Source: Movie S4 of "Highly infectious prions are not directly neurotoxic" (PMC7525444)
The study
The authors purify infectious RML prions (a mouse-adapted strain) from the brains of sick mice, add them or brain homogenates to primary mouse neurons, and follow neuronal morphology by live imaging and later immunostaining.

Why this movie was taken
It is one treatment in the live-imaging series. Cortico-hippocampal neurons from embryonic day 17 FVB mice, 10 days in culture, received high-titre purified RML prions (10^6.7 infectious units/ml) mixed into non-infectious brain homogenate from Prnp0/0 mice (which lack the prion protein), at a brain concentration of 10^-4. The mixture was added after about 20 h of baseline recording. Single panel, label-free phase contrast in grey, no fluorescent marker; IncuCyte S3, 20x objective, one image every 4 h from the same well coordinates. The printed clock runs from 0d 0h to 3d 20h and starts with the baseline, not with the addition. Scale bar 100 µm. The frames do not name the treatment; it is assigned from the file number.

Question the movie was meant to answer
Do the neurites and neuronal cell bodies change after the prion and homogenate mixture is added, and if so, how and when?

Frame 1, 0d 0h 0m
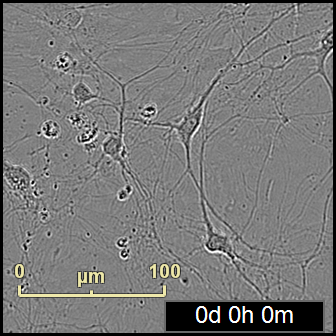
These are primary mouse cortico-hippocampal neurons that have spent 10 days rebuilding a network in the dish. In such cultures, microtubules support the axons and dendrites and carry motor-driven cargo along them, while actin shapes the dendritic spines, which are too small to resolve here. The neurons display PrP^C, the normal prion protein, on their surface. Infectious prions are misfolded assemblies that convert PrP^C into more of themselves. The experiment asks whether a high prion dose, delivered in brain homogenate that supplies no prion protein of its own, damages neurites or cell bodies within days. This well alone cannot separate a prion effect from a homogenate effect.

At this point the network is untreated, about 20 h before the addition, and looks established. Several neurons keep compact cell bodies that taper into thick, branching processes, probably dendrites. The central neuron sends out at least three, and one runs toward the neuron below it. Thinner neurites, smooth and continuous for tens of micrometres, weave between them. The faint parallel streaks beneath may be fine axons or the edges of flat glia. Rounded, granular bodies and beaded fragments among the left-hand neurons are probably cells that died after plating, so some death and fragmentation precede treatment and must be counted as baseline.

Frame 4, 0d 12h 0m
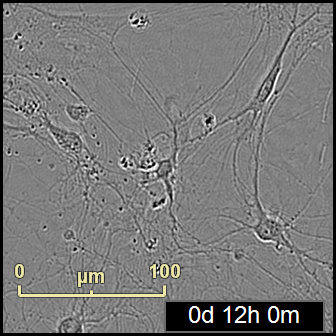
The untreated network is remodelling mechanically while its main connections hold. Part of the shared displacement is the field shifting between images, but the neurons also move relative to one another. The central cell body goes from roughly 55 to 95 µm from the left-hand neuron, and from about 85 to 100 µm from the one below. As this happens it narrows from a multipolar shape to a spindle aligned with its main processes, yet it keeps its branches on both sides. Neurites are contractile and elastic in other cultures, so probably actomyosin tension, uneven adhesion or movement of underlying glia drags the cell bodies; active migration is also possible.

The left-hand neuron's descending process is straight at 8 h and wavy by 12 h, as if tension had slackened. The lower neuron now shows clearer thin side processes, which may be new growth or neurites coming into focus.

There is no widespread neurite breakdown, so "established" did not mean static: displacement and soma reshaping belong to the baseline and cannot by themselves signal toxicity later.

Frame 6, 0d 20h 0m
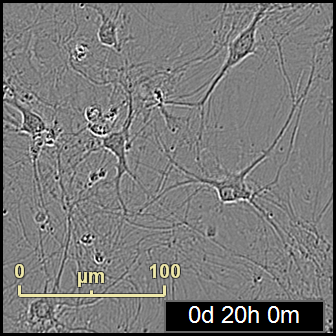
The untreated network is unfastening and re-tensioning its contacts, with no general loss of neurites. The lower neuron's thick upward process lay along the central cell at 12 h; by 16 h it has come free and swings away as a straight line. The central cell's own thinner descending process, which ran beside it, stays behind as a slack bow, so two neurites joined this pair and only one let go. Tension overcoming adhesion unzips paired axons in olfactory cultures (PMC5478281) and could undo such a contact here.

The central cell also moves farther from the left-hand neuron, from about 92 to 111 µm. Its spindle widens again by 20 h, showing that its narrowing was reversible. Its process toward the left-hand neuron now bends sharply at a branch point, and the direct link is no longer clear. The left-hand neuron's slack descending process has straightened below a clearer, triangular soma, though focus may contribute.

A granular cell appears to move tens of micrometres past nearby debris, possibly as motile glia. Treatment is due about now, so detachment and soma reshaping are baseline events too.

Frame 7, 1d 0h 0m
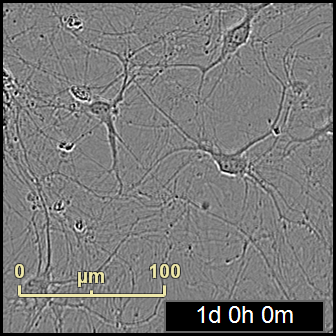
Within about four hours of the expected addition, the neurons keep their cell bodies and main neurites and go on redistributing tension as they did before treatment. The central neuron's process again runs as a continuous line from its branch point to the left-hand neuron's ascending process, so the link I called unclear was probably not lost; sharper focus may help. A neurite from that junction to the lower neuron is now straight, probably pulled taut, while the lower neuron's upward process has bent at an attached granular body.

The rounded granular bodies clustered above the left-hand soma fall from three to one. Adding the mixture may have dislodged loosely attached dead cells; clearance by glia is also possible.

The lower neuron's descending processes now kink where they meet a beaded stretch. Below them, a short curved process with a swollen tip appears beside a long neurite. It could be a new branch, a retracting end or a displaced fragment.

These local changes do not amount to network breakdown. In other hippocampal cultures, purified prions removed dendritic spines within a day, before overall dendrite shape changed (PMC4881977), so injury could precede anything visible here.

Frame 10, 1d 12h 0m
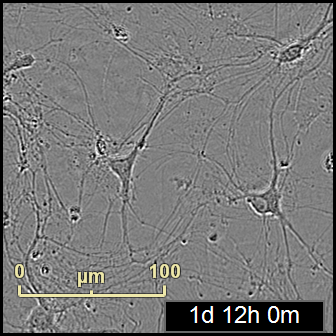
About 16 hours after the expected addition, the neurons keep their cell bodies and thickest processes, but the finer connections are being rerouted. The left-hand and lower neurons draw apart from about 99 to 110 µm by 8 h and return to about 101 µm by 12 h. The lower neuron's neurite to the left-hand neuron's junction is straight at 4 h. By 8 h only its near stretch stays clear, from the soma to a node about 55 µm away; beyond the node it gives way to faint, slack strands. It may have detached from the junction under that pull, or gone out of focus. The lower neuron's separate leftward process becomes knobbly, and by 12 h is distinct only close to the cell. Beading can mark stalled transport or microtubule breakdown, but detachment or defocus could contribute.

The swollen tip I noted earlier stays as an isolated body after its curved shaft disappears, so retraction or fragmentation is likelier than a new branch. A round granular body appears beside the lower neuron by 4 h, above a beaded strand, possibly a dying cell.

Meanwhile the lower neuron's upward and descending processes straighten, and thin curved neurites replace the central neuron's single forked link. This is selective change rather than collapse, and could be treatment injury or ordinary turnover.

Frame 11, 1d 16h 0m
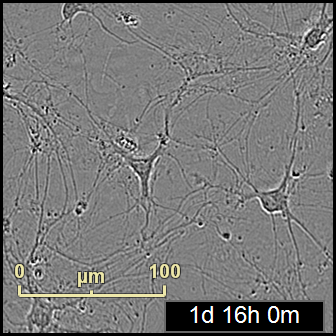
About 20 hours after the expected addition, the neurons are redistributing tension across a network that still holds. The left-hand neuron's soma is drawn into a sharper Y. Its ascending process, nearly straight at 12 h, now bends at a granular knot, while its descending process has shortened and gone wavy, so pull has probably risen above the soma and slackened below it. The central neuron has moved farther away, beyond what field shift explains, and could supply that pull; the left-hand and lower neurons meanwhile close from about 101 to 95 µm.

The lower neuron's soma is narrower and its upward process slants, thinner but unbroken, with a few bead-like bodies along it. Its neurite to the node now runs on as a clearer line to the left-hand neuron's knot, so the two neurons are linked through the node lower down than before, by rerouting or by sharper focus.

A cell body with a long process appears near the upper edge, where none was visible; it probably moved tens of micrometres, though I cannot trace its origin. None of this resembles the progressive fragmentation expected of prion or homogenate toxicity.

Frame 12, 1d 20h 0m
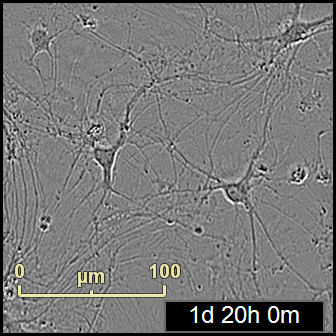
About 24 hours after the expected addition, the neurons are tightening the finer links between them, and the network is holding. The left-hand and lower neurons stay roughly 95 µm apart, so most of their apparent displacement is field shift. Below the left-hand soma, the neurite running obliquely to two rounded bodies has straightened into an unbroken line, while the wavy descending process has become fainter. Pull has probably moved from one branch to the other. The lower neuron's two leftward neurites are straighter and more continuous, and one meets several neurites at a sharper, star-like node, as balanced tension would produce.

The upper-left cell has moved some 15–20 µm relative to a nearby granular body and lost its long sweeping process, suggesting motility or retraction.

The central soma is now a speckled patch without a clear outline. Flattening, early degeneration or defocus could explain this; its surviving neurites argue against collapse so far.

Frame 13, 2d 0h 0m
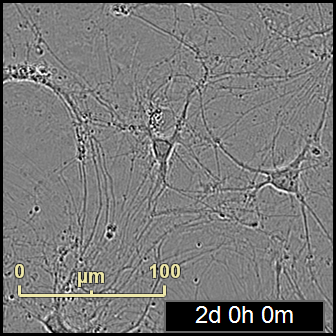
About 28 hours after the expected addition, the neurons keep their main links, although their cell bodies and attached material are changing. Most displacement is a roughly 40 µm field shift, but the left-hand and lower neurons also close from about 95 to 86 µm. The lower soma has become a broader triangle with dark granules, consistent with pull from its processes; organelle clustering, early stress or a focus change could explain the granules. Its leftward neurite still reaches the left-hand neuron's lower branch point.

The granular body above the left-hand soma is looser and more dispersed, perhaps a dead cell breaking up, and the neurites leading left from it look beaded, a possible injury sign. The upper-left cell is no longer where the shift should have carried it; it moved, detached or died unseen.

The smooth area bordered by a neurite bundle has entered with the shift, so it is not evidence of new neurite loss. The central neuron has mostly left the field, leaving its possible degeneration unresolved.

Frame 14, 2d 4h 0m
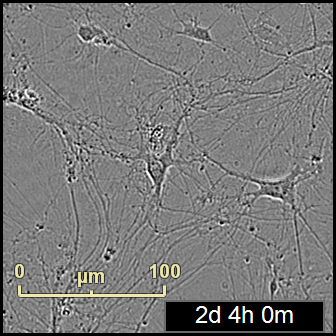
About 32 hours after the expected addition, the neurons still hold their main network under tension, without progressive breakdown. The lower soma has been drawn from a broad triangle into a band with concave margins between its processes, as pull from several attachments would produce, and its upper leftward process stays thick and unbroken. Beyond the field shift, it and the left-hand neuron have closed slightly, from about 87 to 84 µm. The link from the left-hand neuron's upper knot to the lower neuron's process has shortened from roughly 38 to 29 µm and straightened, consistent with contraction or a sliding attachment.

The left-hand soma looks rounder and more granular, and its ascending process is paler and knobblier. Early injury could explain this, as could refocusing. The neurites leading left remain beaded but continuous, so the beading has not become clear fragmentation. The granular body above stays together, weakening my suggestion that it was breaking up. Two somata now lie near the upper edge, several micrometres farther in than the field shift of about 13 µm would bring them, so they probably also moved inward along neurites; they are not evidence of new growth.

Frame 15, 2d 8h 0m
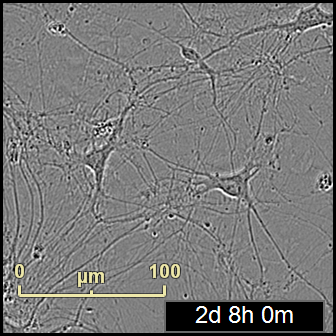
About 36 hours after the expected addition, the neurons are letting their contacts lengthen while the network holds. The left-hand and lower neurons separate from about 82 to 94 µm, beyond the field shift, reversing their recent approach, so that contraction was not one-way collapse. The lower neuron's upper leftward neurite now runs longer and smoother, as if stretched, and its two descending neurites remain unbroken.

The upper cells change most. The spiky soma is missing from its shifted position, and a spindle-shaped soma with a thick process heading toward the lower neuron now sits on a neurite junction, roughly 35 µm from there. The cell probably slid along the neurites, though a different one could have arrived. The other upper soma is no longer distinct: only a compact granular body sits on its process, suggesting local death or detachment. Prion or homogenate injury and ordinary turnover both remain possible.

The large soma at the upper right entered with the shift and could be the central neuron, which would argue against its degeneration.

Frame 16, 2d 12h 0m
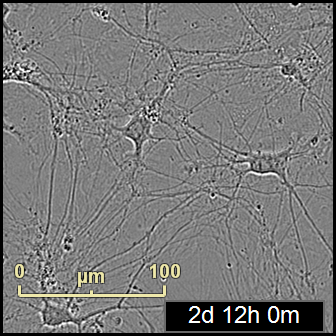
About 40 hours after the expected addition, the neurons are still sharing tension through a connected network, but the left-hand neuron looks weaker. Most displacement is field shift, and the left-hand and lower neurons stay roughly 92 µm apart. The left-hand soma has been drawn to within about 14 µm of the granular body above it, from about 22 µm, and has become a short, concave star. Its thick descending process now fades into a granular stretch, and its ascending process is knobblier. Pull from above could thin the process, but early neurite injury or defocus could look the same.

The lower neuron has widened into a band, and its shorter descending neurite has lengthened from about 54 to 62 µm without breaking, consistent with stretching or growth.

The upper spindle-shaped soma is gone from its shifted position. A dark granular body sits about 45 µm away on a neurite hub: the same cell, moved and rounded, or a different one. The somata at the left and lower-left edges entered with the shift.

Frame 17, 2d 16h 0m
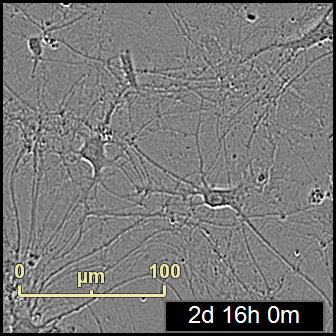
About 44 hours after the expected addition, the neurons still keep their cell bodies and principal neurites, while other cells come and go on their network. After allowing for a roughly 35 µm field shift, the left-hand and lower neurons remain about 90 µm apart. The left-hand neuron's ascending process is thicker and more continuous, which weakens my suggestion of injury there, although its soma is paler and its descending process still fades.

The lower neuron narrows from about 27 to 22 µm and draws away from its descending branch point, exposing a stout stem. The free part of its shorter descending neurite falls from about 62 to 47 µm, but the path from soma to the neurite's far end, stem included, changes little, at roughly 65 to 70 µm. The branch point has therefore moved out along the pair, as the soma withdrew or the two neurites zipped together at their base, and the neurite itself need not have shortened. Nearby, a beaded strand persists without obvious spread.

A compact cell with a short tapering process and a striated, elongated body appear at neurite sites that were empty. Both probably migrated in, perhaps as glia. The dark granular body on the right-hand hub is gone; movement, detachment or death could explain that.

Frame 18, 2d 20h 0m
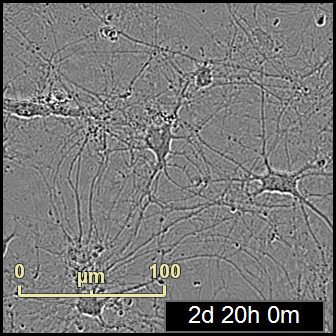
About 48 hours after the expected addition, the neurons keep their cell bodies and main neurites, and both principal neurons look more firmly connected. Most displacement is a roughly 40 µm field shift, and the pair stay just under 90 µm apart. The lower soma has spread again into a concave-sided star. Its upward process is straight and clear, branches run rightward, and the stout stem exposed at 16 h is largely taken back into the soma. Balanced pull from several processes would explain that.

The left-hand neuron's descending process is again continuous to its branch point, so its earlier fading was probably reversible or partly focus, not lasting injury.

The striated body is gone, and a compact granular cell lies roughly 15–20 µm away at the top of the ascending process; probably it moved and rounded up. The cell with the tapering process has left its site. The beaded strand is less continuous, with a small clump nearby, perhaps local fragmentation. The large granular structure at the left edge entered mainly with the shift.

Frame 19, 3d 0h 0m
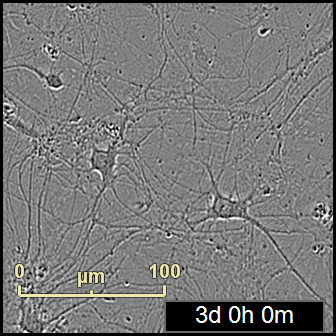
About 52 hours after the expected addition, the network still holds, but the lower neuron's processes are being rearranged. After allowing for a roughly 40 µm field shift, the two principal neurons separate from about 88 to 93 µm. The lower neuron's thickest descending process has swung downward and remains unbroken. The thinner neurite beside it is no longer separate; only faint beaded strands lie below the soma there. A beaded branch leaves the thick process about 45 µm out, but a similar side branch was already attached near there at 2d 8h, so it need not be the missing neurite's free end. The thin neurite may have zipped onto the thick one, slipped out of focus or broken down locally.

The upward process, straight at 20 h, now slants and has a faint gap midway, from a break or loss of focus. The soma looks coarser and more granular, and the arched neurites below are paler; early injury is possible, but not established.

A compact cell trailing a thick process occupies a previously empty upper site, probably by migration. The rounded cell above the left-hand neuron has left. The right-edge clumps entered with the shift.

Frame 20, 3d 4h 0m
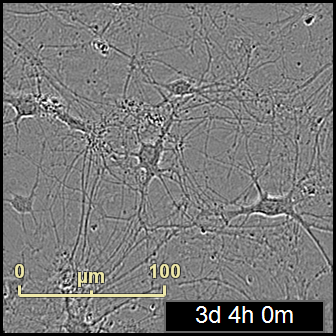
About 56 hours after the expected addition, the neurons keep their network under shared tension, and several possible injury signs from the last note have not progressed. After a field shift of roughly 33 µm, the two principal neurons remain just over 90 µm apart. The lower neuron's soma has been drawn into a longer spindle that tapers into a clearer leftward process. Its upward process now has a thick base and can be followed through the faint midway gap, so that gap was more likely defocus than a break. The thick descending process is unbroken and its beaded branch still leaves about 45 µm out, while the thin neurite beside it has not returned and no further neurite has been lost there.

The upper compact cell and its trailing process are gone. A granular spindle-shaped soma now sits on a neurite junction some 55 µm away, possibly the same cell after migrating along neurites, though a different cell is possible. A small round body beneath the left-hand soma may be a bleb or debris. The two left-edge somata entered with the shift.

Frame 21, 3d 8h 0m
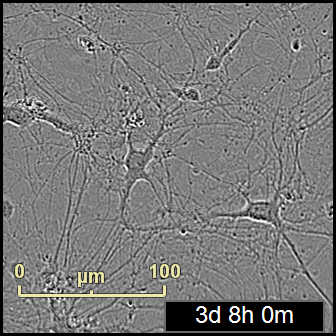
About 60 hours after the expected addition, the neurons still hold their main network, while tension moves between branches and other cells travel over it. The two principal neurons stay just over 90 µm apart. The lower neuron's leftward process is darker and tapers smoothly, its descending process is straight and unbroken, and its upward process leans into a taut link toward the left-hand neuron. The left-hand soma has become an X above a wider arch of descending processes, as pull from several attachments would produce. The small body beneath it is gone, so it was transient, whether bleb or debris.

From the upper neurite hub, the branch down to the granular knot now stops short, while a diagonal neurite is straighter and clearer. The branch may have detached and retracted, swung onto the diagonal, or broken locally.

A compact cell with a thick process of roughly 40 µm occupies an empty upper site, probably by migration. The spindle-shaped soma persists, shifted about 15 µm along its neurites, so my suggestion that it was the earlier compact cell is less secure.

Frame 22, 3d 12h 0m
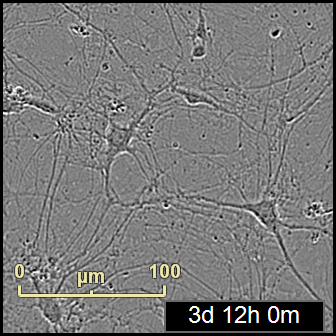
About 64 hours after the expected addition, the lower neuron is shifting its tension from one set of attachments to another without losing its main processes. Its soma changes from a horizontal spindle to an oblique wedge and moves away from the left-hand neuron, widening their separation from about 93 to 115 µm, beyond field shift. It approaches the beaded branch on its descending process, from about 49 to 36 µm; that process now curves but stays unbroken.

The taut diagonal link between the two neurons is no longer traceable. It may have detached, freeing the soma to move, or broken under that pull. The leftward process has meanwhile become a continuous line of at least 50 µm, probably stretched or zipped onto existing neurites; growth is possible.

The left-hand soma is fainter and nearer its granular knot, but its arch persists, so injury remains uncertain. The upper compact cell keeps its place as its process swings, while the spindle-shaped soma is longer and has apparently slid about 20–25 µm.

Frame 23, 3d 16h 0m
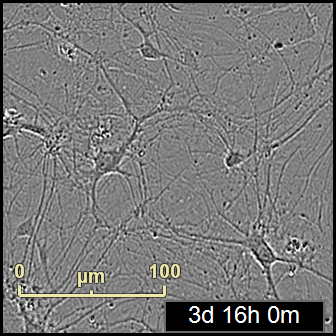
About 68 hours after the expected addition, the lower neuron is re-anchoring in its new position. Beyond a field shift of roughly 20 µm, it and the left-hand neuron separate further, from about 115 to 125 µm, slower than in the previous interval. Its wedge-shaped soma becomes longer and better defined, its leftward process stays continuous and taut, and its rightward process is thicker. Pull shared by these attachments would explain this. A diagonal neurite of at least 25 µm at its upper margin is also clearer, so part of the missing link may have survived.

The left-hand soma is rounder and still granular, but its ascending process and arch persist; injury remains possible.

The spindle-shaped soma is gone from the curved neurites. A compact cell about 40 µm farther along them is probably the same cell, migrated and rounded up. The upper compact cell has also left its site; another soma about 30 µm away may be it. The network shows no general fragmentation.

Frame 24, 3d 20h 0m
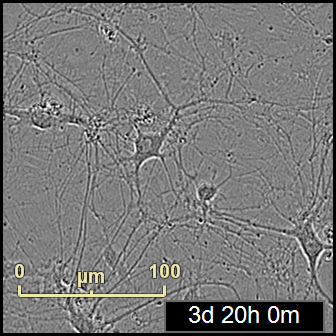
About 72 hours after the expected addition, both principal neurons still hold their main processes under tension. Beyond a field shift of about 28 µm, their separation grows only from about 125 to 130 µm, so the lower neuron's displacement is slowing. Its soma has been drawn from an oblique wedge into a concave-sided triangle, with its leftward, descending and diagonal neurites unbroken. The left-hand soma is more angular and clearly outlined above a persistent arch, which weakens my suspicion of injury there.

A rounded cell now sits on a previously empty neurite junction, probably after migrating in. The curved-neurite cell and the upper soma have left their sites. The curved-neurite cell, roughly 55 µm away, is the likelier source; the upper soma would have had to cover about 100 µm in four hours. Neither can be traced.

Across the recording, local links were remodelled and some strands beaded, without progressive network collapse. That argues against rapid, widespread toxicity here, but cannot exclude spine or synaptic damage, or slower effects.

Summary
Cultured neurons form a network in which neurites connect and mechanically hold cell bodies. Tension and adhesion probably determine where somata sit and which neurites run together. During baseline (0d 0h to 0d 20h), the neurons already changed shape, the central soma narrowed and rewidened, and a process came free from a neighbour. Rounded granular bodies and beaded fragments were present from 0d 0h; most of those above the left-hand soma were gone by 1d 0h.

After the expected addition at about 0d 20h, the left-hand and lower neurons kept cell bodies and main processes. They drew apart to about 110 µm at 1d 4h to 1d 8h, closed to about 84 µm by 2d 4h, and then stayed roughly 88–95 µm apart through 3d 8h. Between 3d 8h and 3d 12h the lower neuron moved away as a taut link disappeared; it then slowed, ending about 130 µm away by 3d 20h. Finer neurites straightened, rerouted, beaded or were lost, while compact cells appeared and vanished on the network. The central neuron largely left the field around 2d 0h, so its fate is unknown.

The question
Cell bodies and neurites changed, but I saw no progressive degeneration attributable to the mixture. Changes after addition mostly resembled baseline remodelling: 0d 12h to 0d 20h already shows soma reshaping and detachment. Granular somata and faded or beaded neurites at 2d 0h to 3d 0h mostly failed to progress, and 3d 20h still shows shaped somata with continuous processes.

Companion movies support this. With infectious brain homogenate, somata and neurites fade by 1d 0h and the network is granular by 1d 8h. With Prnp0/0 homogenate alone, neurons keep remodelling and stay connected to 3d 20h, as here. Small dark granules rise about 1.5-fold from baseline to the last day here, against 1.2-fold with that homogenate alone and 2.2-fold with infectious homogenate; with one shifting field each, the smaller differences are not reliable.

The movie answers partly. It argues against rapid, widespread morphological toxicity over about 72 h. It cannot reveal spine or synaptic loss, which purified prions caused within a day in other hippocampal cultures (PMC4881977), or show conversion. It follows few cells, and the time of addition is not marked in the frames.

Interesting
1. The lower neuron moved about 20 µm farther from its neighbour between 3d 8h and 3d 12h, when a taut link became untraceable. The link may have restrained the soma. An earlier link also slackened at 1d 8h, yet the two then came back together, so restraint by one neurite is at most part of the cause. Cutting single neurites by laser, with and without myosin II inhibition, would test this.

2. Neurites probably changed partners by adhesion: a process came free from the central cell by 0d 16h, and the branch point of two descending neurites moved outward by 2d 16h and back by 2d 20h. This could rewire bundles without growth; tension and adhesion compete in this way in olfactory axons (PMC5478281). I am moderately sure of the first, less of the second, and unsure whether the thin neurite missing at 3d 0h merged or was lost. Sparse membrane labelling and adhesion-molecule blockade would help.

3. Compact cells repeatedly appeared at neurite junctions, including 2d 8h and 3d 20h. They may be glia or immature neurons using neurites as tracks, but identity is unknown and four-hour gaps prevent secure tracking. Imaging every few minutes with glial and neuronal reporters, in treated and untreated wells, would identify them and show whether prions alter their traffic.

